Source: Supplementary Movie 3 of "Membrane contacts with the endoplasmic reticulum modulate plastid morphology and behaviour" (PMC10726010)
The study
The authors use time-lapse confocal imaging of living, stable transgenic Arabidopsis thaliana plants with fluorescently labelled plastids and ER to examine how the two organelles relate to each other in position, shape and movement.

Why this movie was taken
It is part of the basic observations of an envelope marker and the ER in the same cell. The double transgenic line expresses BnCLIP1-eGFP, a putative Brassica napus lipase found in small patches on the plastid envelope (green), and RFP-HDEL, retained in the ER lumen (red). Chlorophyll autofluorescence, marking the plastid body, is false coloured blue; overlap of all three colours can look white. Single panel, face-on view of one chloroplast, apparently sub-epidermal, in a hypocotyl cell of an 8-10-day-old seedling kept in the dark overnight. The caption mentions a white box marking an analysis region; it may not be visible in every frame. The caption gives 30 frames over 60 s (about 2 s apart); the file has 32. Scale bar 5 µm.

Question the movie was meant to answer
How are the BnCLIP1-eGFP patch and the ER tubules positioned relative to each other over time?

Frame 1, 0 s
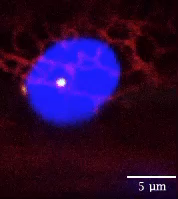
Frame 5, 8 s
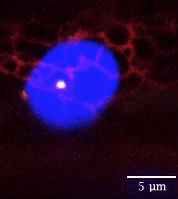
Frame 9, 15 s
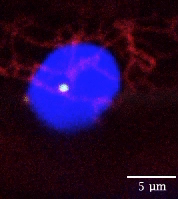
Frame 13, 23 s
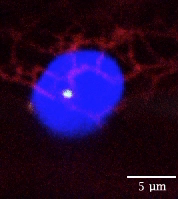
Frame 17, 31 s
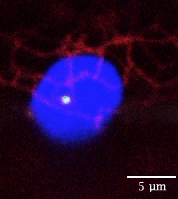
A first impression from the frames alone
The share of RFP-HDEL signal at the patch is high, low for about 40 s, then high again. Seen: the patch has comparable RFP-HDEL and eGFP overlap at 0-8 s, with an RFP-rich fringe. From about 12 s its core is eGFP-dominated with little RFP, although eGFP is fully bright again by then. This lasts through 46 s, and RFP overlap returns progressively from 52 to 60 s. My notes dismissed the overlap change at 10 s as a focus slip, but a brief slip cannot explain a shift lasting tens of seconds with eGFP bright for much of it. Inference: an ER node or flattened tubule may lie over the patch at first, leave, and be replaced late from another side, so the patch would be an intermittently occupied ER docking place. Occupancy would answer the movie's question more directly than distance to one tubule. A difference in focal depth between the two channels could mimic it.

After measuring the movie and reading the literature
Red at plastid patch mostly follows green
At one green spot on one chloroplast, the red signal drops after 10 seconds and rises again in the last few, but most of it moves with the green signal and with focus, so the movie does not show the endoplasmic reticulum docking on the spot, leaving and coming back.

First what cannot be settled: no single-label plant at these settings, sequential-line scan or z-stack exists, so spill-over and focus cannot be measured directly. All counts concern one central patch on one chloroplast in one movie.

The first reader proposed that an ER node sits on the BnCLIP1-eGFP patch, leaves for about 40 s and returns. The drop is real: red falls from 202 to 171 units between 0-10 s and 12-33 s while green is level. But the core is brighter in red than any ER on the face in 32 of 32 frames, clipping whitens the first frames, and the red share is not low for a single 40 s stretch: it recovers when green fades, falls when green rebounds, and is about 1.0 again only in the last two frames.

Most red probably is eGFP spill-over (about 65%). It lies at green's position and follows it (r = 0.83), both lasers fire together with a 555-630 nm red band, and Supplementary Fig 1 shows YFP in that band. Several results speak against a simple version: only 2 of 4 large green steps give the same slope, red is wider than green in 4 of 4 frames, and patches in Figs 2E, 3A and 4 show no clear red copy.

After subtracting green, a residual high-low-high course remains (56, 19, 28, 26, 47), and none of 253 overlapping patch-free discs shows both changes at that size. Maps place ER on the southern edge early and at the lower left late. Yet the early drop is not special: from frame 5 to 7 patch red loses 16% and patch-free ER spots a median 14%, 4 of 13 at least as much. ER spots follow the patch through the movie (r = 0.73), and the second patch has a similar course. Focus is therefore at least as likely as ER movement for the drop; ER gathering at the lower left is the better reading of the final rise. Contact is below light-microscope resolution, so docking is untested and unsupported.

The paper averages this movie to Pearson 0.93 and Manders 0.947 and calls the association strong and persistent; I found no spill-over correction. It already describes transient contacts and rearranging ER, and PMC7461843 describes dynamic contacts. What remains is a caution, inferred from an 8-bit display movie: the coefficients may be inflated by green light in the red channel.

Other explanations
1. Focus change, with or without a channel offset, as main cause of the early drop: about 50%. FOR: it follows directly on the green dip at frame 6; ER spots fall by a median 14% with the patch's 16%; the second patch, about 4 µm away, drops too. AGAINST: mean face ER brightness does not fall over the epoch (62 to 64); the two patches agree poorly frame to frame (0.23); ER spots picked at their maximum tend to fall anyway (median 3%).

2. ER tubule or node shifting beside the patch: about 35% for the early drop, 60% for the final rise. FOR: residual maps; 0 of 253 patch-free discs shows both changes at this size. AGAINST: 4 of 13 ER spots drop as much at the same step; automatic ridge tracking was too noisy to give a distance.

3. True intermittent docking on the patch core: about 5%. AGAINST: the residual around the patch never goes away (wing about 40 of 70); the core stays red in 32 of 32 frames; light-microscope resolution cannot show contact.

4. Bleaching or gain: <5%. Face ER is stable over the first 18 frames, and the red-green slope does not step at frame 6 to 7.

5. Clipping alone: contributes to the white look in frames 1-5, but unsaturated pixels show the same drop.

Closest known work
Nearest: PMC10726010 (source, opened): same movie and patch; reports average overlap, transient contacts and rearranging ER. Left as new: only the time course of red at this patch and the caution about spill-over and focus, both from one patch.
PMC7461843 (Li et al. 2020; opened, passages): split-GFP ER-chloroplast reporter; abstract calls these contacts dynamic and actively remodelled; warns that simple colocalisation does not always reflect proximity.
PMC3202582 (Tan et al. 2011; opened, passages): BnCLIP1-eGFP/ER overlap in tobacco; no time course in passages read.
PMC8990311 (2022; opened, passages): loose ER cage around chloroplasts; no BnCLIP1 occupancy in passages read.
PMC11255254 (2024; opened, passages): VAP27 at ER-chloroplast contacts, FRAP; different proteins.
Searches 24-27 and 30 found no time course of ER signal at a BnCLIP1 patch.

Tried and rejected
- Raw R/G as occupancy: it rises when green fades and falls when green rebounds.
- Bleaching or gain: no step in slope or early face ER.
- Frame 6 (10 s) as ER leaving: red and green dip together and the residual stays high (57); it falls at frame 7.
- My first reading, that synchronised jumps prove spill-over: ER spots also change (median -10% at 5 to 6, +24% at 25 to 26; 3 of 13 and 2 of 8 as much as the patch), and the 6 to 7 step has slope only 0.25. Probability lowered.
- My first reading that ER movement best explains the early drop: lowered after the 5 to 7 test.
- Automatic southern-ridge tracking: too noisy.
- Movie 4 as spill-over coefficient: red near saturation. Movie 1: patch red equals background (57 vs 56), but no red channel displayed. Movies 5 and 6: stromal YFP; only 10 and 2 patch detections in dark ER (excess red/green medians 0.26 and 0.30).

